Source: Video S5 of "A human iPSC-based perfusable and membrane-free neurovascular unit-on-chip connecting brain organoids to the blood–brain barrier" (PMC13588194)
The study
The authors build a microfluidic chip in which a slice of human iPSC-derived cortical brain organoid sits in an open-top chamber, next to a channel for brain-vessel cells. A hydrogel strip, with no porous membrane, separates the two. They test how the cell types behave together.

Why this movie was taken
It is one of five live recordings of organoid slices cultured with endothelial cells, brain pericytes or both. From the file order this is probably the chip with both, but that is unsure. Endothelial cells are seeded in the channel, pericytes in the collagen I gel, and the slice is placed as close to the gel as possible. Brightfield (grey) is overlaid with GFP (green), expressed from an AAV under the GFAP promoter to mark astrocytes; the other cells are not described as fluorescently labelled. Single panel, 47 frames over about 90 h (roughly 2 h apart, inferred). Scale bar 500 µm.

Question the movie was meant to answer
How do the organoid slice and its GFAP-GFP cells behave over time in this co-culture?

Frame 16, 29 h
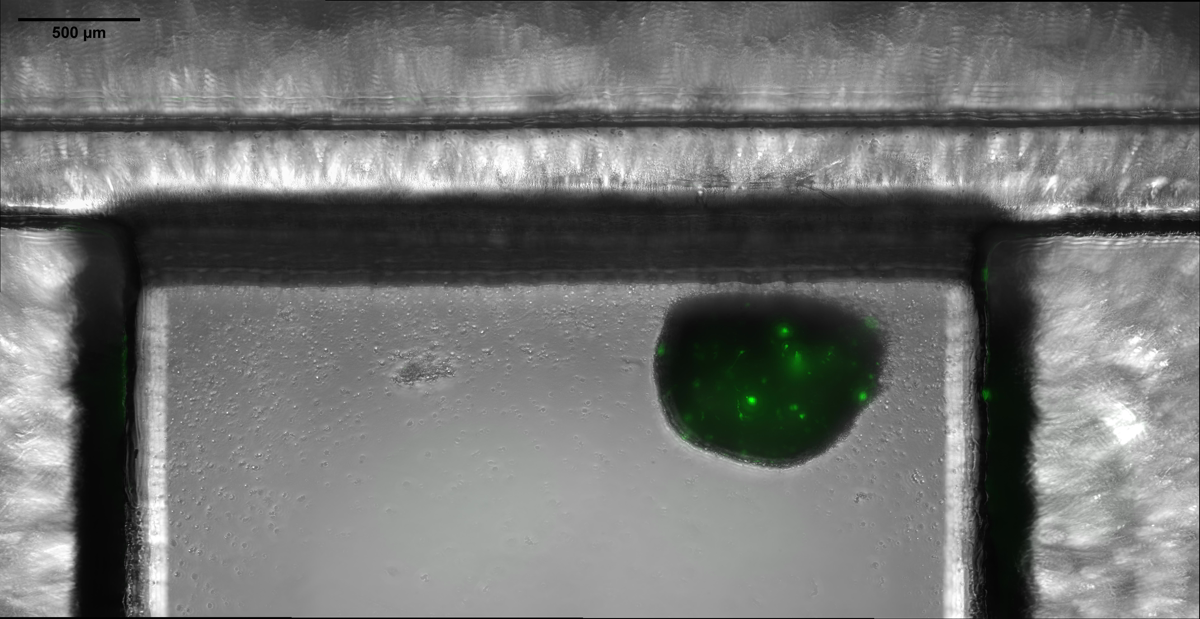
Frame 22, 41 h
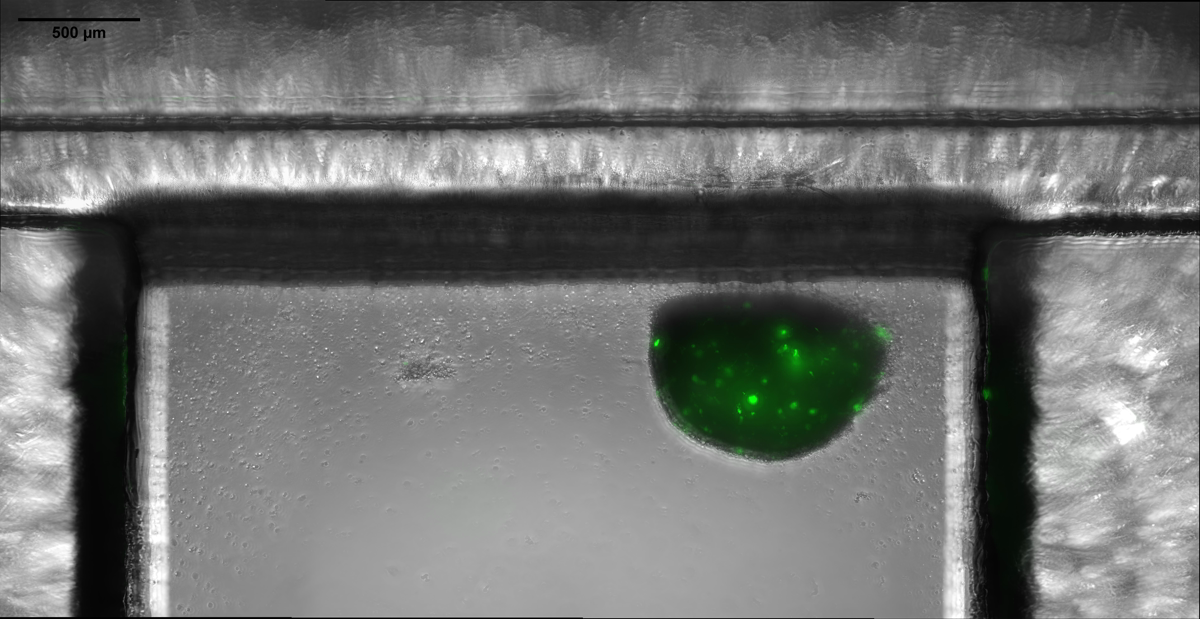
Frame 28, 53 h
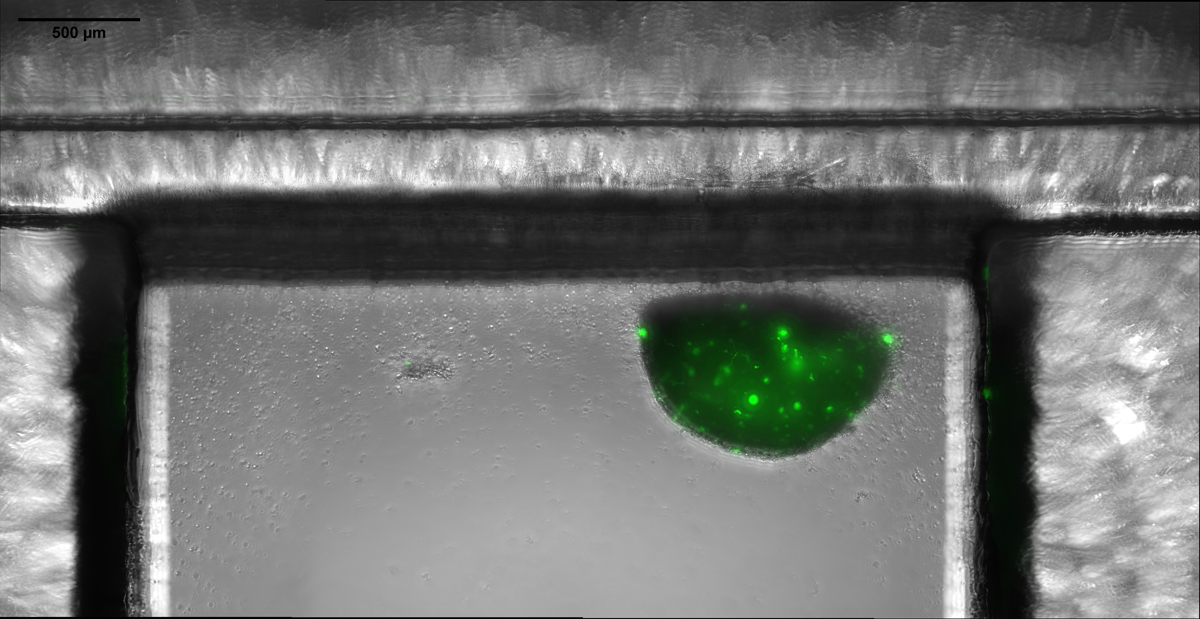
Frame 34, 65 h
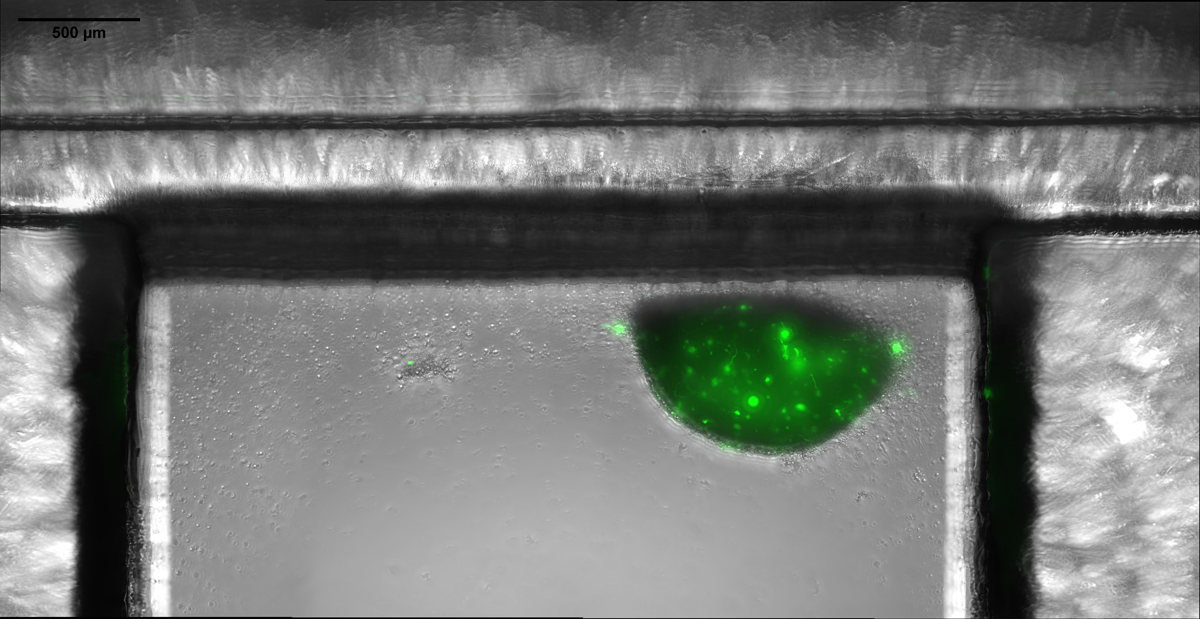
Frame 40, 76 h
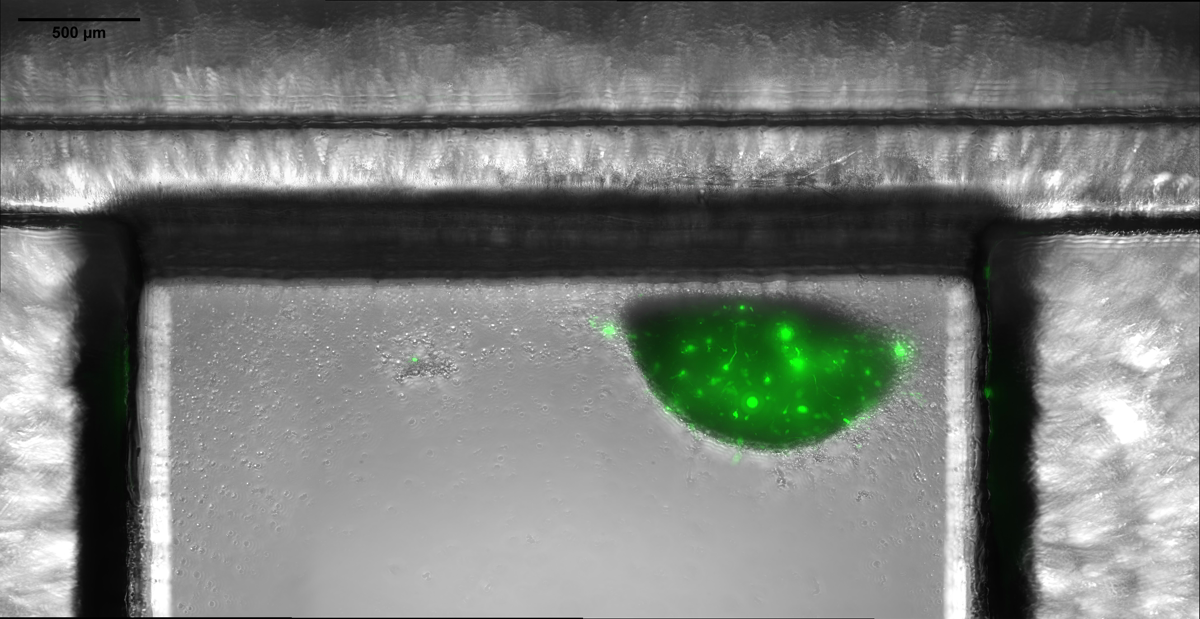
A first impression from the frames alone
A GFAP-GFP cell or small cluster caps each corner of the slice as the corners sharpen. Frames: from about 41 h a bright labelled body sits at or near the tip of both gel-side corners. These corners sharpen most and move outward while most interior labelled cells hold position. One body later leaves the slice; the other becomes large and spiky and stays at its corner. Inference: these cells may act as leaders that grip the floor and draw tissue behind them, so glial traction could shape the slice. Alternatives: labelled cells are passively carried into corners, or thin corners simply reveal GFP better. With only two corners, coincidence is possible. The notes treat the two bodies separately.

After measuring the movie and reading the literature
Glowing cells near slice corners, probably not leaders
Two glowing astrocyte-lineage bodies come to lie near the two gel-side corners of one brain-organoid slice, but only one of the two corners clearly sharpened, and it began to do so before its body came near and continued after that body left, so the idea that these cells shape the slice is not supported.

The decisive tests of a leader role (ablation, traction, a label for all cells) do not exist for these movies, so cause is untested. What can be examined is the order of events at two corners of one slice.

Two GFAP-GFP bodies do come to lie near the two gel-side corners, but only one of two corners sharpens. On the left, the body is on the side of the slice by frame 3, about 310 µm from the apex. Apex curvature rises from 0.020 to 0.035 per pixel by frame 7 while the body is still about 240 µm away, stays roughly flat to frame 23, then rises to 0.047 at frame 31 and 0.066 at frame 47. The body never reaches the sharpest point (closest about 80 µm) and is outside the tissue from frame 31, after which the margin advances about 65 µm more. On the right, a body stays at the corner from about frame 20, yet curvature shows no trend and the margin moves only about 41 µm.

Several measurements go against my reading. The left margin was static until the body approached (x=665 to 664 over frames 1-13), moved fastest as it arrived (3.1 µm/h) and slowed after it left (2.8, then 1.8). The left margin bins that advanced most had high label rank until frame 40. The slice in folder other4 leans towards a label-advance association (3 of 4 intervals, p 0.09), and the curling slice in other3 is nominally positive (3 of 4, p 0.02-0.03, uncorrected). The left body may also stay linked to the slice through unlabelled cells.

On the other side, this movie shows no significant association in 0 of 4 intervals reaching p below 0.17, and the fastest front in five movies, in folder other2, advances with little label. Unlabelled cells fringe both corners. None of four other movies repeats the paired caps.

Both bodies move 13-16 pixels more than the interior tissue predicts between frames 17 and 30 (90th-percentile residual 6). I infer active travel along the rim; later the right body moves largely with the tissue.

The source text reports sprouting, partly labelled migration and whole-slice movement. Fig. S3C, apparently this chip, shows the left corner sharpening with no labelled cell at its tip. Main Fig. 5 could only be read as caption and text. Curved tips bias leader formation in epithelia, so the idea was reasonable. General unlabelled outgrowth is the better account, at about 70%; a contribution from the left body is not excluded.

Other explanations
1. GFAP-GFP leaders help draw a corner out: about 12%. For: timing of left margin advance and high label rank there. Against: sharpening began earlier and continued later, 0 of 1 constantly capped corners sharpened, and folder other2 advances with little label. Untested: force.

2. Passive carriage as the sole cause: about 5%. For: the right body's excess over tissue motion is only 4.8 px at frames 23-30 and 31-40. Against: 2 of 2 bodies exceed the fit by 13-16 px at frames 17-30, though the fit is extrapolated to the rim.

3. Thin or refocused corners reveal GFP: about 8% as the main cause. For: the right body goes from blurred to compact and brightens 4.6-fold against 2.3-fold. Against: the left body is tracked from frame 3.

4. Corner geometry gathers motile cells: about 5%; untested, two bodies only.

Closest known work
Nearest opened: PMC13588194 (source, opened in passages plus 12,000 characters): same slices, GFAP-GFP cells migrating out, whole-slice movement. Left as new: only the positions and timing of two bodies at two corners of one slice.

PMC6110746 (opened, passages): epithelial wound margins; high-curvature beaks impose high local traction that biases leader formation, while followers select leaders. Differs: epithelium, measured forces.

PMC13615234 (opened, passages): rat cortical spheroids after electrical stimulation; higher traction near the periphery where microglia were enriched; GFAP-positive astrocytes largely stayed in the core. Differs: species, stimulus, no corner cells.

PMC3585413 and PMC12527913 (search abstracts only, not opened): traction at pattern corners in a model; curvature-dependent epithelial migration.

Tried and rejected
A first segmentation clipped the gel-side edge and was redone. Margin-label correlation, 5 movies x 4 intervals: main 0 of 4 significant; other1 negative in 4 of 4; other2 negative in 4 of 4 (not significant as a positive association); other3 nominally positive in 3 of 4; other4 leaning positive in 3 of 4, none below 0.05. No multiple-test correction. Masks in other1, other2 (late) and other4 are clipped at the gel side, so the other4 corner is judged mainly by eye. Duplicate files and the mp4 were not opened. Searches for glial leaders in spreading neural tissue found nothing closer. My first version labelled this an artefact; changed, because the bodies are real and what stands (labelled cells migrating at and out of the rim, the slice moving) is in the source paper.

